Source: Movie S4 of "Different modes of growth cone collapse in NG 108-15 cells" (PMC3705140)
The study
The authors film growth cones, the motile tips of outgrowing neurites, in cultured NG108-15 neuroblastoma hybrid cells. They use fluorescence time lapse to follow how the actin and microtubule cytoskeletons behave as neurite outgrowth is regulated. Cells grow in a dish without imposed guidance gradients.

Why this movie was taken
It is one of the example recordings of a single growth cone. Cells were transiently co-transfected with mCherry-LifeAct (red, filamentous actin) and EMTB-3XGFP (green, microtubules). It is one panel with both colours overlaid, taken on a confocal laser scanning microscope with a 63x oil objective. In a typical growth cone, actin bundles form finger-like filopodia within and beyond a flat peripheral lamellipodium, and microtubules fill the neurite and spread in the central domain. The printed clock runs from 00:00:00 to 00:12:00 (read as 12 min; about 25 distinct frames, so roughly 30 s apart). Scale bar 5 µm. No drug treatment is mentioned.

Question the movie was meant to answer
How do the actin structures and microtubules of this growth cone change over time, and do its shape and position change?

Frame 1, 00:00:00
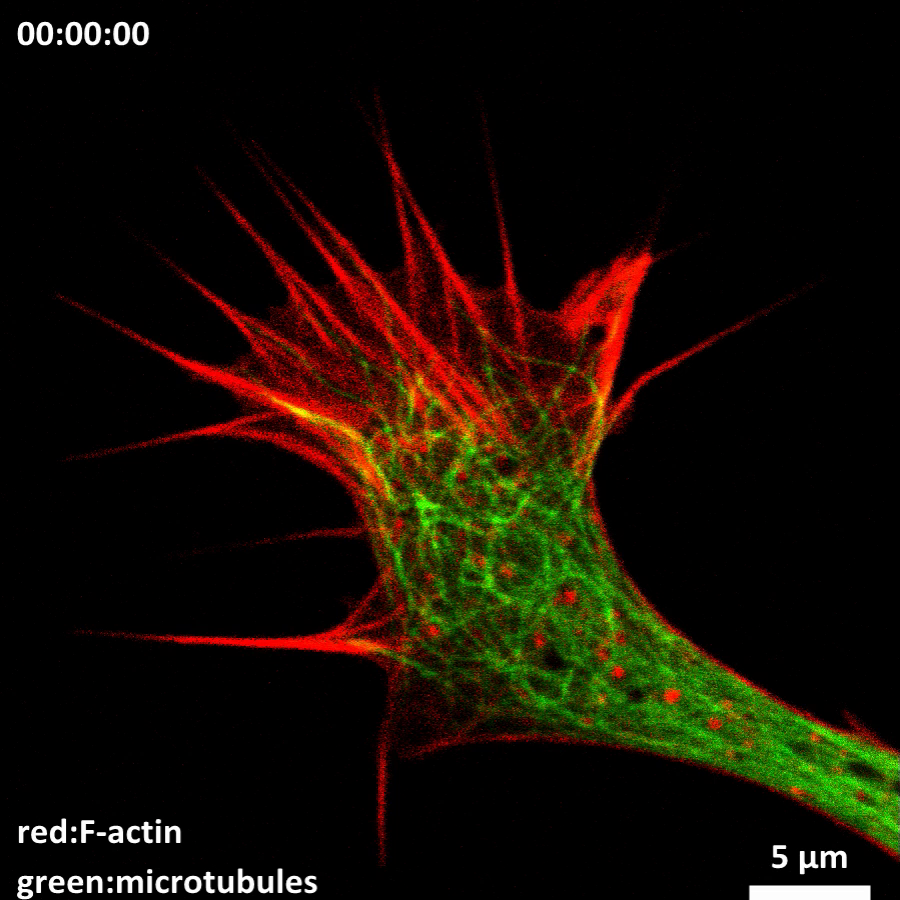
This growth cone is the motile tip of a neurite, where two polymer systems divide the work. In growth cones generally, actin polymerises at the leading membrane and pushes out lamellipodium and filopodia, while myosin-driven retrograde flow carries filaments rearward. When adhesions couple that flow to the substrate, the edge can advance, and dynamic microtubules follow, bringing transport and consolidating new neurite. LifeAct reports filamentous actin and EMTB reports microtubules, so the movie can test whether rearrangements of one accompany those of the other, and whether the cone advances, turns or retracts.

At the start the cone is well spread and polarised. Its distal fan carries many straight filopodia, several reaching 5 µm or more past a thin actin veil, with bundle roots running back to the central domain. Filopodia also project from one side of the cone's base, and a dense actin band at one distal corner is probably a ruffle or folded edge. Microtubules are packed lengthwise in the neurite, then splay into a curving, partly looped meshwork. Roughly ten fine ones already explore the veil, several beside bundle roots. The strongest overlap with actin lies along the fan's two flanks, suggesting that bundles there guide or capture them, and another enters the first couple of micrometres of the long basal filopodium. LifeAct puncta farther back may be actin patches or vesicles carrying the probe. A single frame cannot reveal flow or direction of growth.

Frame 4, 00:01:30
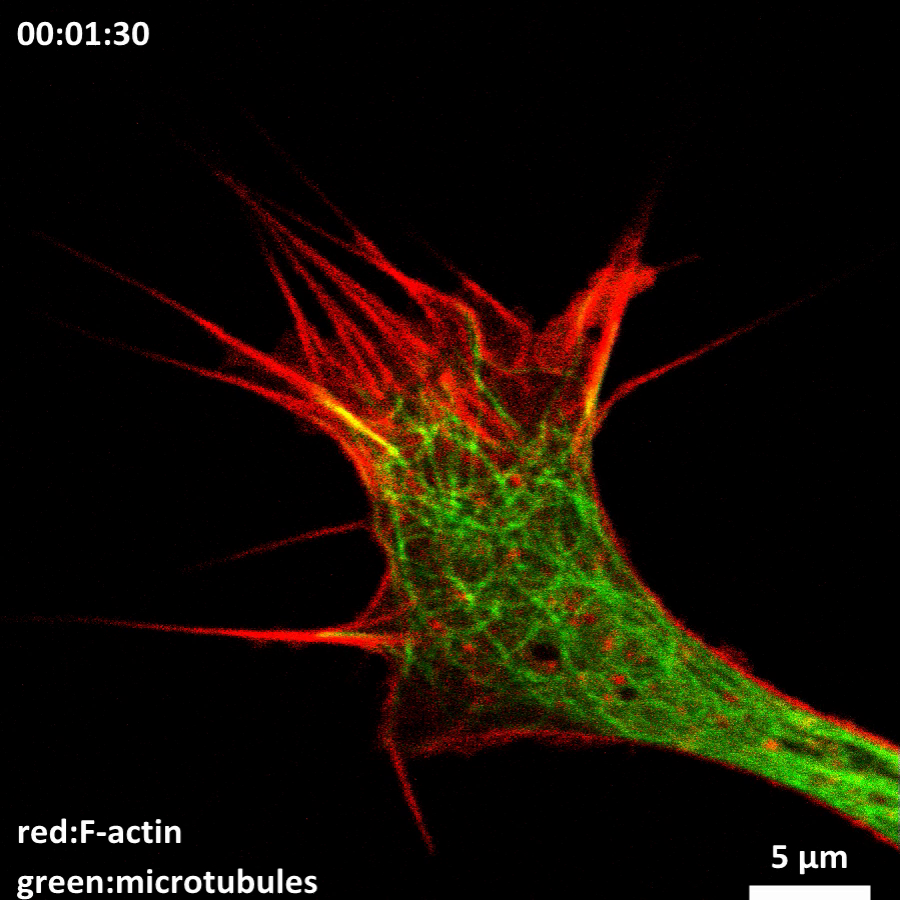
The growth cone is reorganising its leading edge without clearly advancing. Its central filopodia sweep sideways toward one flank, mostly after the first 30 s, and several converge at their tips, while the veil between them draws back by roughly 1-2 µm. Those filopodia are probably weakly attached, so actin flow and myosin pulling can swing and gather them as membrane support shrinks. One bundle becomes sharply kinked, as expected if it is compressed or pulled unevenly, though partial lifting out of the focal plane could also shorten what is visible. Protrusion continues elsewhere: the long filopodia on the opposite flank and at the cone's base lengthen.

Microtubules reorganise with the actin. The longest fine ones in the half of the veil toward which the filopodia sweep disappear by 1:30, leaving only short stubs there, so their exploration of the fan is brief. One that remains lies along the kinked bundle and shares its bend, suggesting physical coupling, while those on the flanks form straighter, stronger overlaps with actin. In the basal filopodium the microtubule tip jumps outward by about 1.7 µm in 30 s, then falls back slightly, ending more than 1 µm farther out, consistent with growth or sliding along the bundle. The neurite shaft stays in place.

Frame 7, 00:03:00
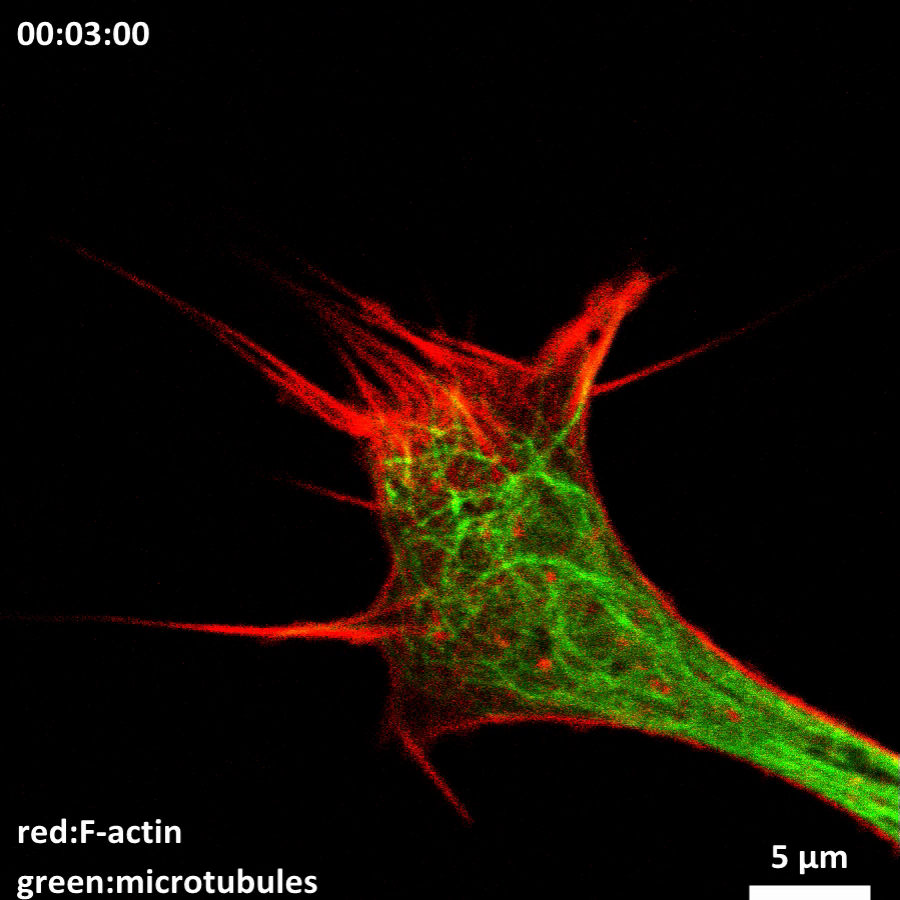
The growth cone now contracts its distal fan more than it protrudes. Over 90 s the veil edge between the flanks withdraws by about 2 µm, the left-hand group of filopodia draws inward, the two main flank bundles merge into one band whose base shifts about 1.5-2 µm toward the cone axis, and the central filopodia shorten and crowd together. Retrograde flow plus myosin contraction, outpacing tip assembly where adhesion is weak, would explain this, but neither flow nor myosin is imaged. The opposite flank's thick actin band largely holds, so it is probably better anchored, and the shaft stays put: the cone narrows rather than the neurite withdrawing.

Microtubules in the contracting fan lose ground with the actin. The one in the kinked bundle is gone by 2:30, and the straight one on the contracting flank first bends, then disappears from it, leaving a tight hairpin at the cone margin by 2:30; this points to buckling or rearward carriage, perhaps with depolymerisation. The basal filopodium behaves differently: its microtubule extends about 1.5 µm farther by 2:00 and keeps that reach to 3:00, so loss is local to the collapsing fan rather than general. Behind the fan, the meshwork coarsens into thicker, looped strands, probably as microtubules are swept together and bundle.

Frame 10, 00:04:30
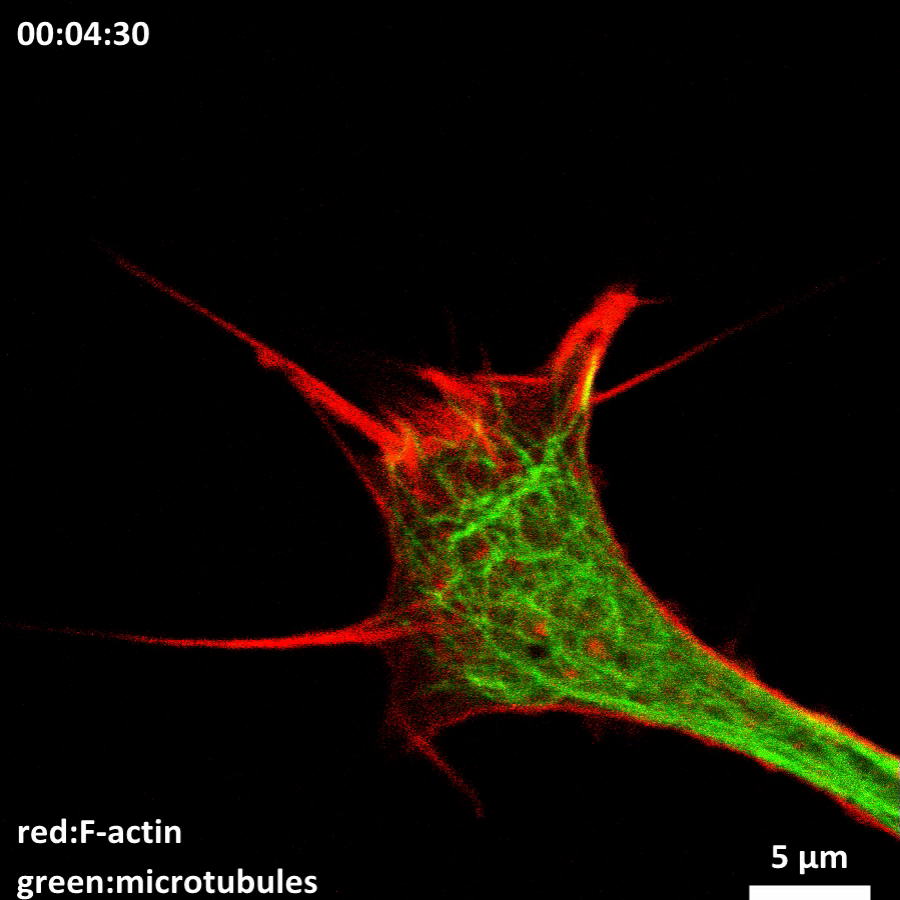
The growth cone keeps contracting, and most of its central filopodia collapse into the body. They shorten and crowd into a short actin stub, mainly after 4:00, while the veil edge draws back by about another 1-2 µm. The left flank bundle moves inward by a similar amount without losing much length. A short side filopodium swings toward that bundle and by 4:30 bridges it to the cone's margin, probably by lateral contact and zippering. The opposite actin band narrows and shortens slightly, yet still holds.

Microtubules condense into a thick oblique strand across the cone behind the retreating actin, roughly parallel to the edge. Rearward actin movement may sweep and compress them into this array. Forward delivery of microtubules from the neurite into a stalled tip is an alternative, because in other neurons pausing cones accumulate looped microtubules as bulk advance continues [PMC6275320]. The basal filopodium keeps its microtubule until 4:00 and loses it within the next 30 s while its actin bundle hardly changes, as expected for rapid depolymerisation or withdrawal, so an intact bundle does not guarantee retention. EMTB overlap nevertheless strengthens along the persistent flank band, and by 4:30 thin microtubules reach into the remaining veil. The shaft stays in place, with small actin spikes appearing along it.

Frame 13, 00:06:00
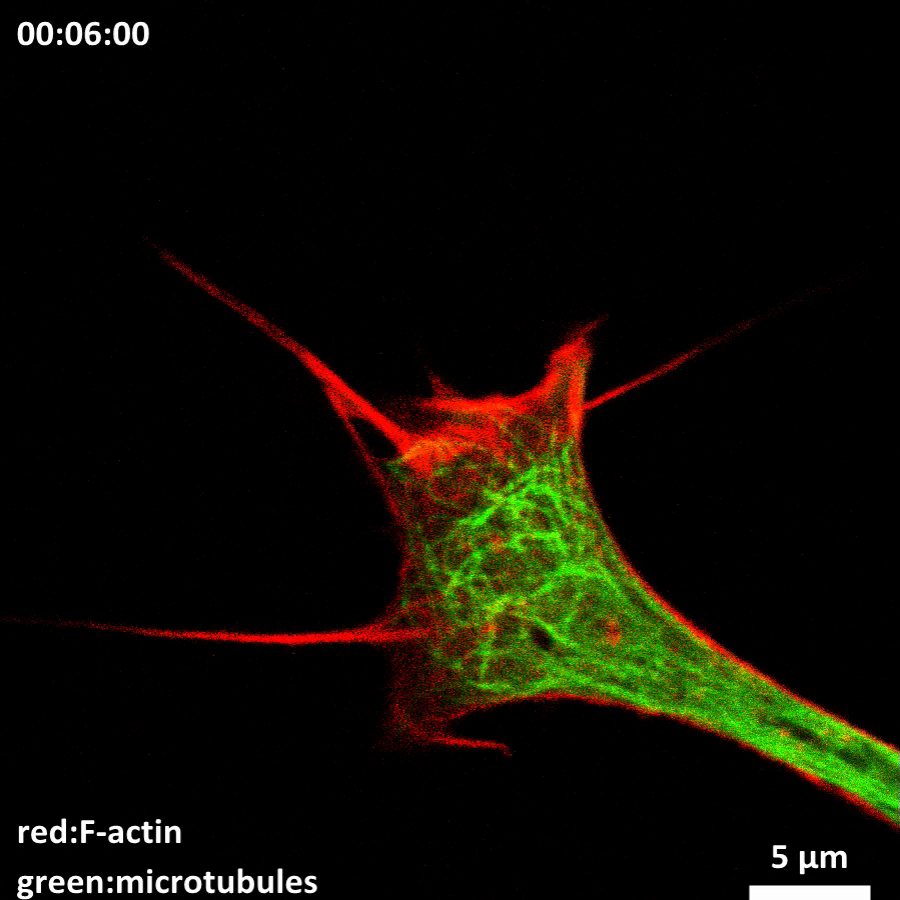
The growth cone's last well-spread flank now gives way, so retraction involves the whole distal edge. The right-hand actin band shortens slowly until 5:30, then faster, losing about 2-3 µm in all. Between the flanks, the collapsed filopodia merge into a dense transverse actin band along a concave edge about 1 µm farther back. This shape suggests contractile tension between remaining anchor points, though myosin and adhesions are not imaged. The left bundle's tip withdraws about 2 µm, and a gap opens beside the filopodium joined to it. The lowest basal filopodium swings toward the shaft.

Two or three near-parallel microtubules occupy the right band at 5:00-5:30, but most of this signal is gone at 6:00. This weakens the earlier idea that the band was a stable refuge: microtubule entry did not prevent its retraction. The thick oblique strand loosens into several arcs, and fine loops curl behind the actin band, probably buckled by compression. The shaft stays extended, but its base narrows by roughly 0.5 µm, mainly as one margin moves inward, so contraction or straightening also reaches the neck of the cone. A thin filopodium nearly 5 µm long stands on the shaft at 5:00 and is gone by 5:30, along with the smaller spikes.

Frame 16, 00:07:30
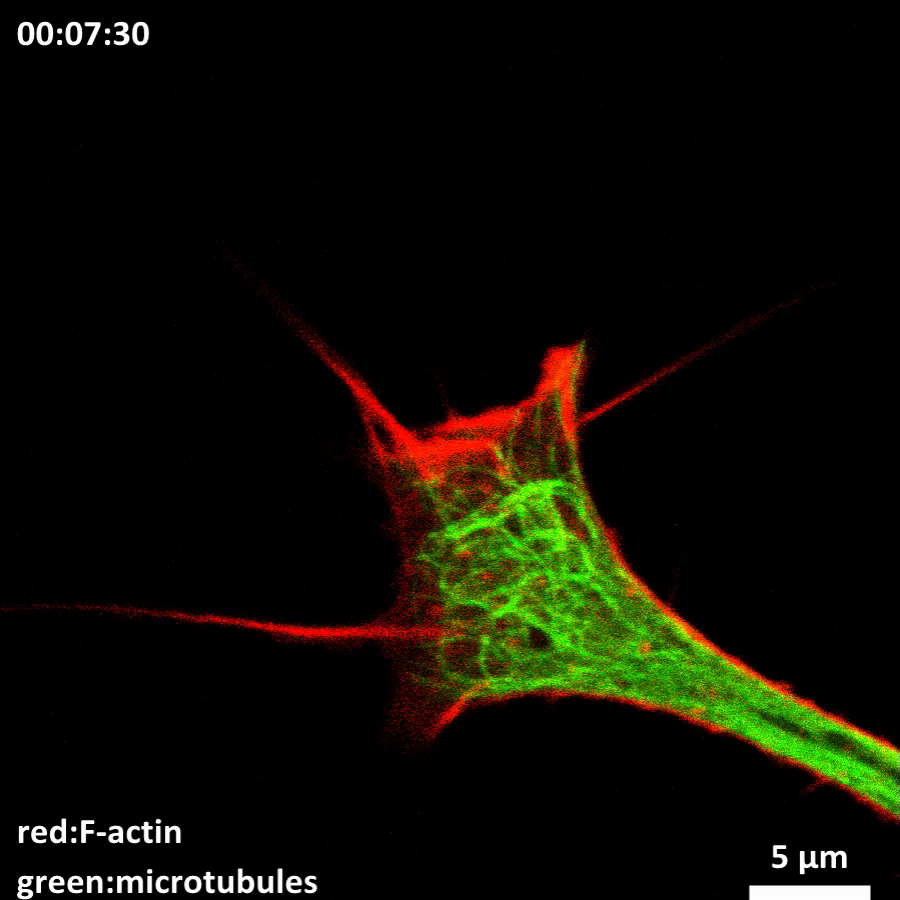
The growth cone keeps contracting, but more slowly. Its transverse actin edge withdraws only about 0.5-1 µm over most of its width as separate strands compact into a thicker band, and the right actin horn shortens by up to about 1 µm. The left bundle swings inward; its outer half dims sharply at 7:30 but can still be traced almost to its earlier tip, so it has probably tilted out of the focal plane more than shortened. The gap beside its partner filopodium narrows, consistent with the two zippering together. The short lowest basal filopodium disappears as a separate process by 6:30, probably reabsorbed into the corner beside the shaft. The long basal filopodium does something new: from 6:30 a thin actin veil 3-4 µm long spreads along one side of it, then narrows against the bundle by 7:30, a small burst of branched actin assembly in an otherwise retracting cone.

Microtubules now do two things at once. Most gather into a thick arch behind the actin edge, probably bent and bundled by compression, but from 6:30 several fine, roughly parallel ones run past it into the right flank, and by 7:30 EMTB signal reaches the horn's tip. The earlier microtubule loss from this flank was therefore temporary. Renewed entry while the horn fails to advance suggests that microtubule extension alone does not drive protrusion. The shaft holds, and a few tiny actin spikes reappear along it.

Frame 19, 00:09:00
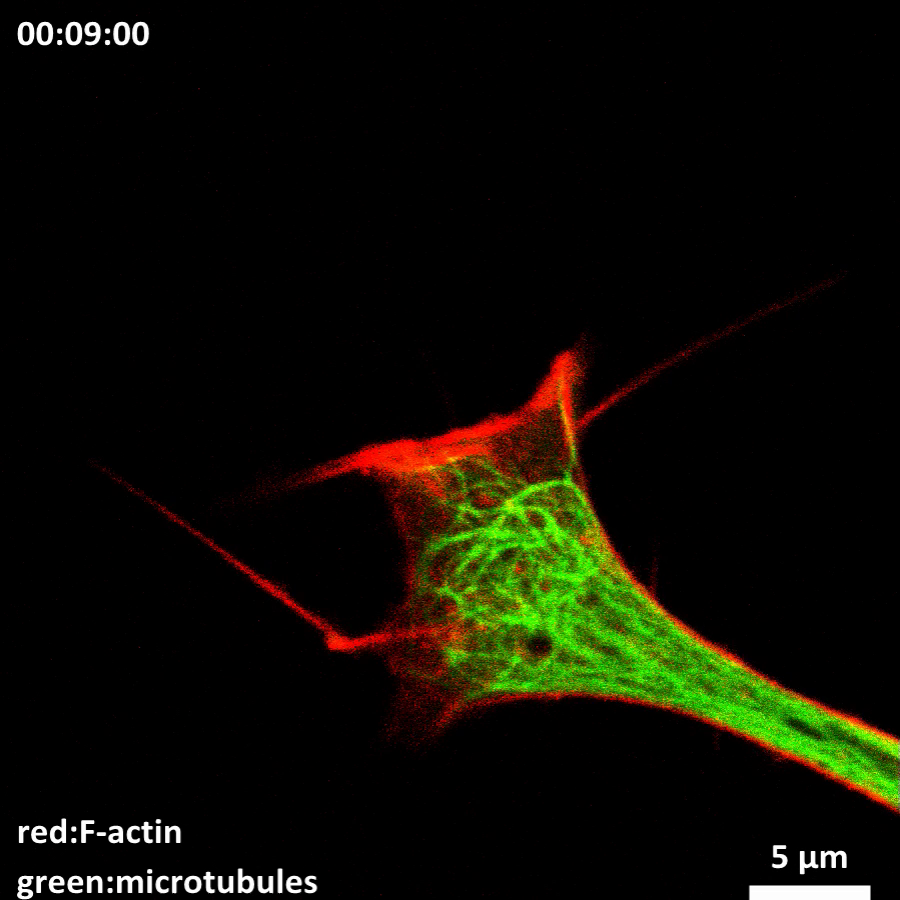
The growth cone's retraction slows further, and most of the change is now in its filopodia. The long basal filopodium bends at 8:00 and is sharply kinked by 8:30, within the stretch that carried the side veil. Its outer part swings toward the distal side while the inner part holds its line, and LifeAct concentrates at the kink, which itself slides about 0.6 µm toward the cone by 9:00. The outer part is therefore probably loosely attached, and a kink that travels argues against a fixed adhesion as the only cause. Buckling under compression is one possibility; another is a locally softer bundle, since in hippocampal growth cones filopodia bend where fascin-linked actin gives way to cofilin-decorated actin [PMC9068697]. The left bundle rotates backward until it lies almost in line with the transverse actin band, and the gap to its partner closes. It looks short at 8:00-8:30 and longer at 9:00, so it probably swung through another focal plane, though retraction and regrowth remain possible.

Several fine microtubules persist in the right flank until 8:30, then only one prominent strand remains, lying along the horn's actin bundle. That fits selective retention or bundling there, yet the horn does not advance. Behind the edge, the thick arch loosens into finer arcs, so this barrier-like array is dynamic. The shaft holds.

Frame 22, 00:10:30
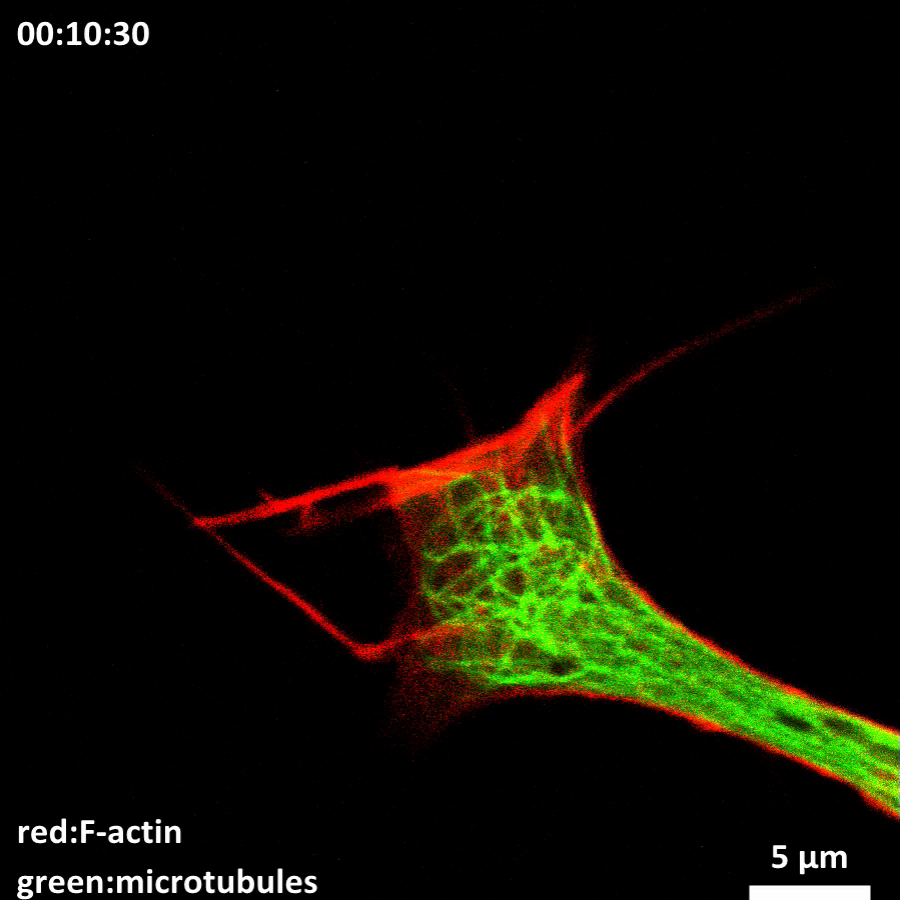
The growth cone's left actin bundle joins its basal filopodium, while slow retraction continues. The bundle's faint outer part sharpens at nearly unchanged length and reaches the filopodium by 10:00, supporting the earlier idea of movement into the focal plane. By 10:30 they remain in contact, enclosing a gap against the cone margin. The bundle then carries short side spikes, a sign of local actin assembly, and one of them meets a second, shorter actin strand that now projects beside it from the cone's corner. Whether bundle and filopodium adhere or merely touch is unresolved.

The filopodium's tip and kink draw back by nearly 2 µm and about 1.3 µm, and the kink broadens as its LifeAct accumulation fades. Its outer part may be pulled inward with the retreating bend. The horn and long right filopodium also shorten slightly.

Microtubules lose the remaining arch and form a looser network that approaches the actin edge. By 10:30 one runs along the transverse actin band to the base of the left bundle. From 10:00 another enters the horn region, so retention of a single strand there was temporary; by 10:30 the outermost EMTB signal there has drawn back about 1.7 µm, more than the horn itself. This remodelling has not restored advance, and the shaft holds.

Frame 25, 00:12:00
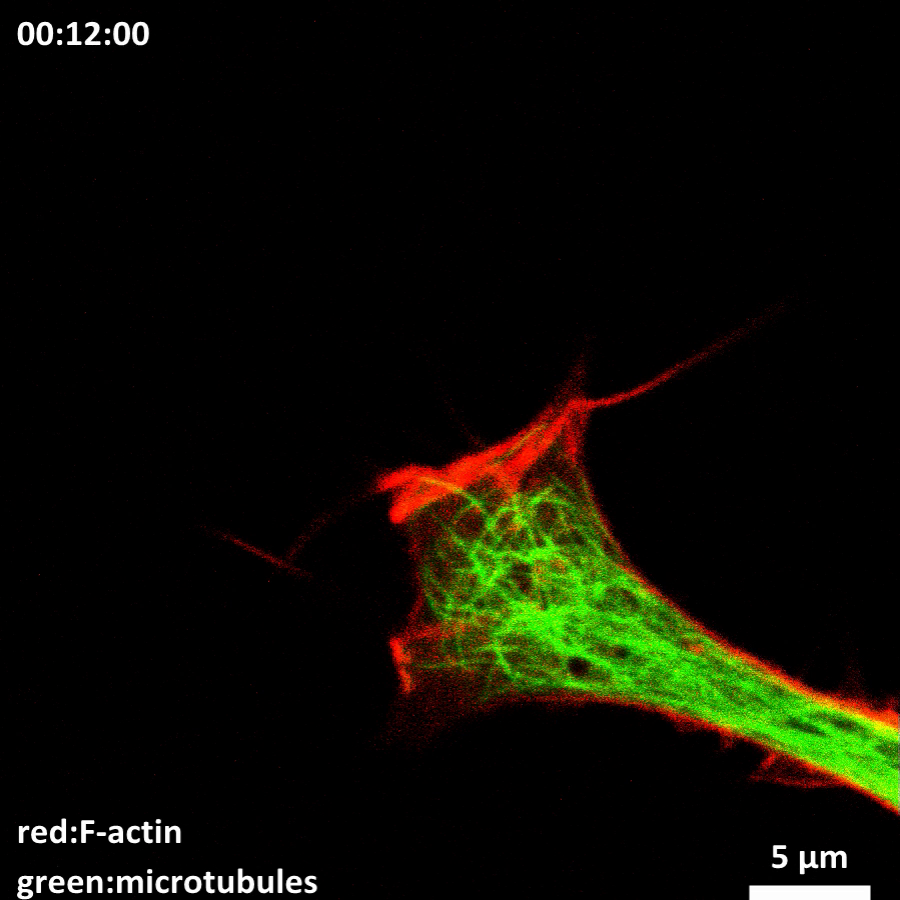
The actin loop beside the growth cone's left margin abruptly collapses. The joined bundle and basal filopodium persist at 11:00, but by 11:30 a blunt, forked stub, matching the two strands present before, and a short, dense actin bar at the old kink remain. The limbs between dim by about 90%. A faint straight strand still ties the outer remnant to the stub at 11:30 and has slackened into an arc by 12:00, so the bundle side stays linked, favouring real adhesion over mere contact, while the filopodium side is almost lost. Rapid actin loss, failure of an adhesion or filaments followed by recoil, or lifting out of focus could each explain this. The outer remnant shifts inward by 3-4 µm. The horn shortens by about 1 µm, bringing its tip to the long right filopodium's base.

One microtubule still curves into the left stub. By 11:30 another follows the horn's actin band, meeting a fainter strand from the side flank at a sharp angle, while the two earlier flank strands are gone. Actin spikes, the longest nearly 4 µm, sprout along the shaft from 11:30 as actin also thickens its margin, so actin assembly continues away from the contracting tip. Over 12 min, the fan contracts into a compact cone without visible neurite withdrawal; microtubules repeatedly re-enter its edge without restoring advance.

